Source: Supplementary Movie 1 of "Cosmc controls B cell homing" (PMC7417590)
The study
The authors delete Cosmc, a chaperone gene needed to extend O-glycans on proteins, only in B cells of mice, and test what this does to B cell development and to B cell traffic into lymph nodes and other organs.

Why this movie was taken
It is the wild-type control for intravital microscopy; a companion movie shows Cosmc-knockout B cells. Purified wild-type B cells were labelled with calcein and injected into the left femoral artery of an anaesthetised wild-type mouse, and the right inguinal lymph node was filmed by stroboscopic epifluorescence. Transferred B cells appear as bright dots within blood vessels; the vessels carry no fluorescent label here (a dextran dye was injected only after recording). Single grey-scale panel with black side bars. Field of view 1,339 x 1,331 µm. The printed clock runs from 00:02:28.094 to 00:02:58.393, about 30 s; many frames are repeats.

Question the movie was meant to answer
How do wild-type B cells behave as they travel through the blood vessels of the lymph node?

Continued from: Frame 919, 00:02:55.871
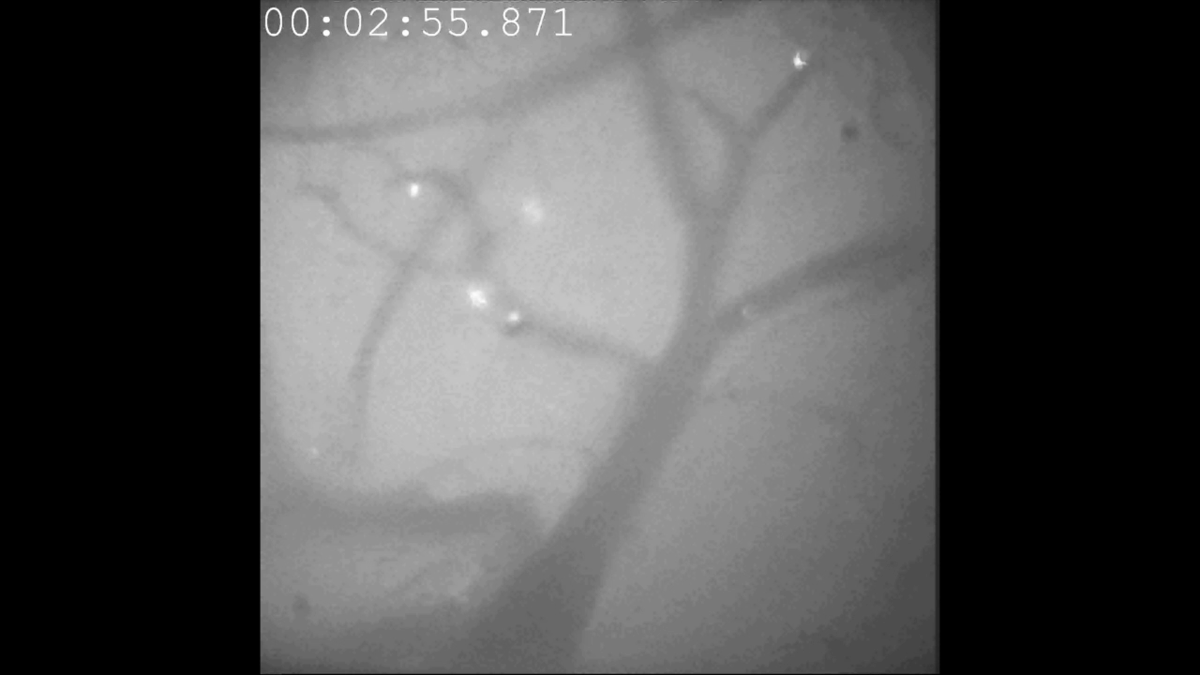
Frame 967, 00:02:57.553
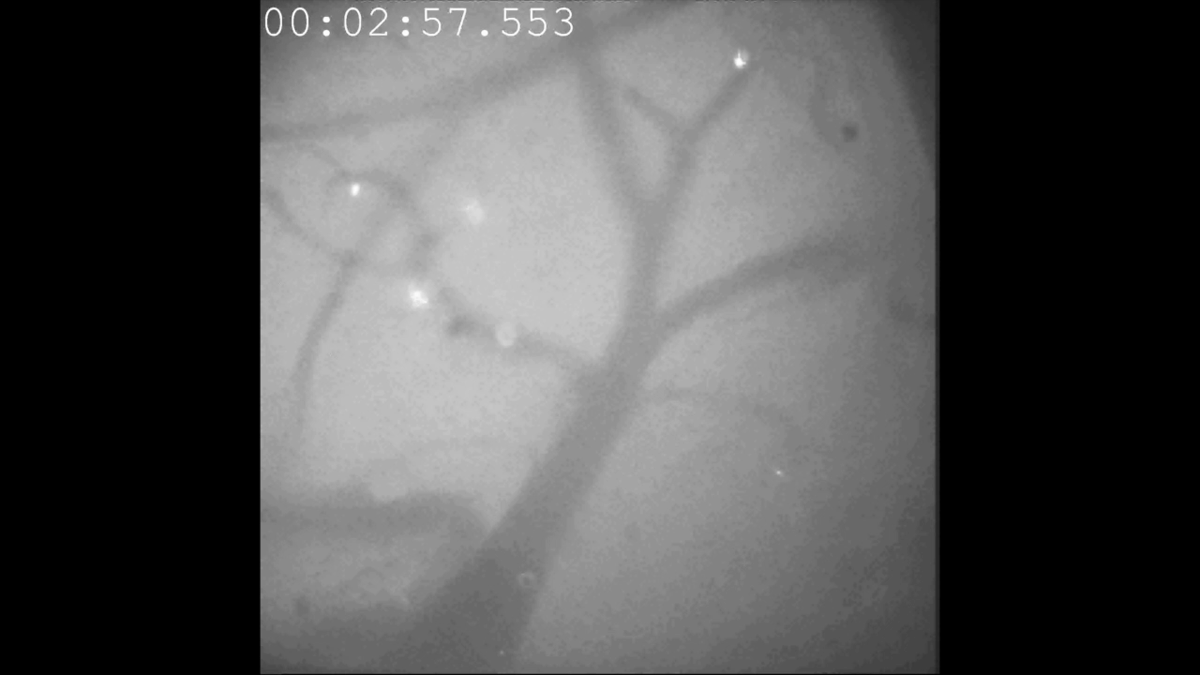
The B cell at the mouth of the lower side branch has let go, so its stop was a pause and not arrest. It moved no more than about 5 µm for 1.4 s, making the hold about 2.1 s, close to the first pause seen in the small upstream branch. It then edged about 25 µm down the branch in 0.16 s and covered some 90 µm more in the next 0.12 s. At roughly 0.7 mm/s that last step is more than ten times its rolling pace, as expected when the last selectin or weak integrin bonds break. It went out of focus as it left, so it changed depth, and its release shows this branch is perfused below the cluster.

Another lurch of about 300 µm briefly exposed a broad dark band, probably a large vessel beside the node. Three bright B cells moved along it together at about 0.4-0.5 mm/s relative to the node, slower than free cells in the trunk. That fits slow flow in a wide vessel, or a path near its wall. The upstream cell has now held for about 14.5 s. The looping-branch cell, briefly out of view, returned to the same place after over 29 s.

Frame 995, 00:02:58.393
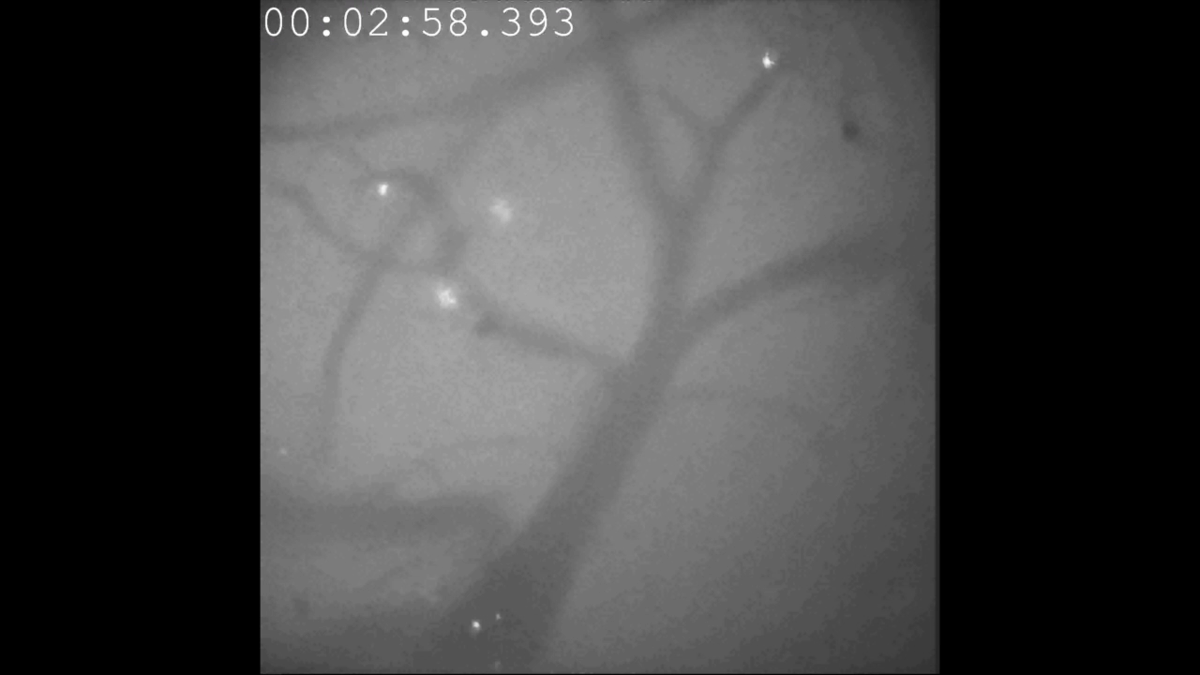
The B cell that let go in the lower side branch has gone straight into free flow, which confirms the release and shows blood draining from that branch. It covered the rest of the branch at about 0.8 mm/s, then travelled down the trunk at 0.8-1.1 mm/s to the wide end without being recaptured. It stayed toward its own branch's side, so unmixed laminar streams can again explain its path.

A defocused B cell in the wide trunk moved at only about 0.2-0.3 mm/s, probably in the slow layer near the wall; adhesion is not required.

The upstream cell has now held for about 15 s, and the looping-branch cell and most of the cluster for 30 s, all shifting about 55 µm with the vessels. The looping-branch cell meets even the strict sticking criterion, although plugging or an extravascular position remains possible. The wild-type baseline therefore includes free flow, probable selectin-braked rolling, reversible pauses and durable holding, but this clip shows no crossing of the vessel wall.

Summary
The inguinal node's venules collect blood from small branches into a widening trunk, and B cells must grip the wall to leave that flow. In lymph nodes generally, L-selectin supports rolling, then chemokine-activated LFA-1 supports arrest. Free cells crossed the trunk at roughly 1 mm/s throughout, for example at 02:29 and 02:49-02:50. One cell crept through the confluence at about 115 µm/s, then probably released (02:29-02:31). Another travelled along a small upstream branch from about 02:29: it paused for about 2.1 s while a second cell overtook it at 0.9 mm/s, rolled at about 40 µm/s, nearly stopped for 0.8 s at the fork near 02:37, then let go in stages and was last seen in the upper trunk at 02:38.8. A later cell caught at the far end of the same branch near 02:40, slipped about 8 µm near 02:43, then held for about 15 s to the end. Near 02:54 a cell pulled away from the cluster, paused for about 2.1 s, released near 02:57 and flowed down the trunk. The looping-branch cell and most of the cluster held for all 30 s, riding with the tissue when the node lurched.

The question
Wild-type B cells mostly flowed through the large venules, while some were braked in smaller branches, pausing reversibly or holding. The movie answers this partly. The roller overtaken at 02:32.3 and still rolling at 02:35.6, and the cell held in the same branch at 02:43.9, 02:51.4 and 02:58.4, show braking and durable holding best. The looping-branch cell meets a 30 s sticking criterion; the newly caught cell does not, because its final hold was cut off by the clip's end. Plugging and extravascular positions remain possible for held cells, the molecules are unseen, and no cell visibly crossed the wall. Too few cells were followed for reliable rolling or sticking fractions, and Cosmc's effect requires the companion movie.

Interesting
1. Two B cells slowed in the same small branch, while trunk cells passed. For the roller, weak flow or blockage is an unlikely sole cause, because another cell overtook it at 0.9 mm/s; this branch may carry more adhesion ligand. Confidence is high that the roller was braked at the wall, low for the molecule. Stain peripheral node addressin (MECA-79), map flow with beads, and block L-selectin.

2. Two pauses, in different branches, each lasted about 2.1 s before release, and the first roller of the pair also nearly stopped for 0.8 s at a fork. They may reflect failed integrin activation. Confidence is high that the pauses occurred, low that their similar length matters. Measure many pauses with pertussis toxin-treated cells or LFA-1 blockade; a shift would implicate Gαi signalling or integrins.

3. A B cell separated from the cluster, which became shorter and dimmer as it left. Held cells might capture others and later shed them, or flow might break up a loose aggregate. Confidence is high that a member left, low for the mechanism. Use two-colour B cells, labelled vessels and high-speed confocal imaging, and check the injected suspension for clumps.

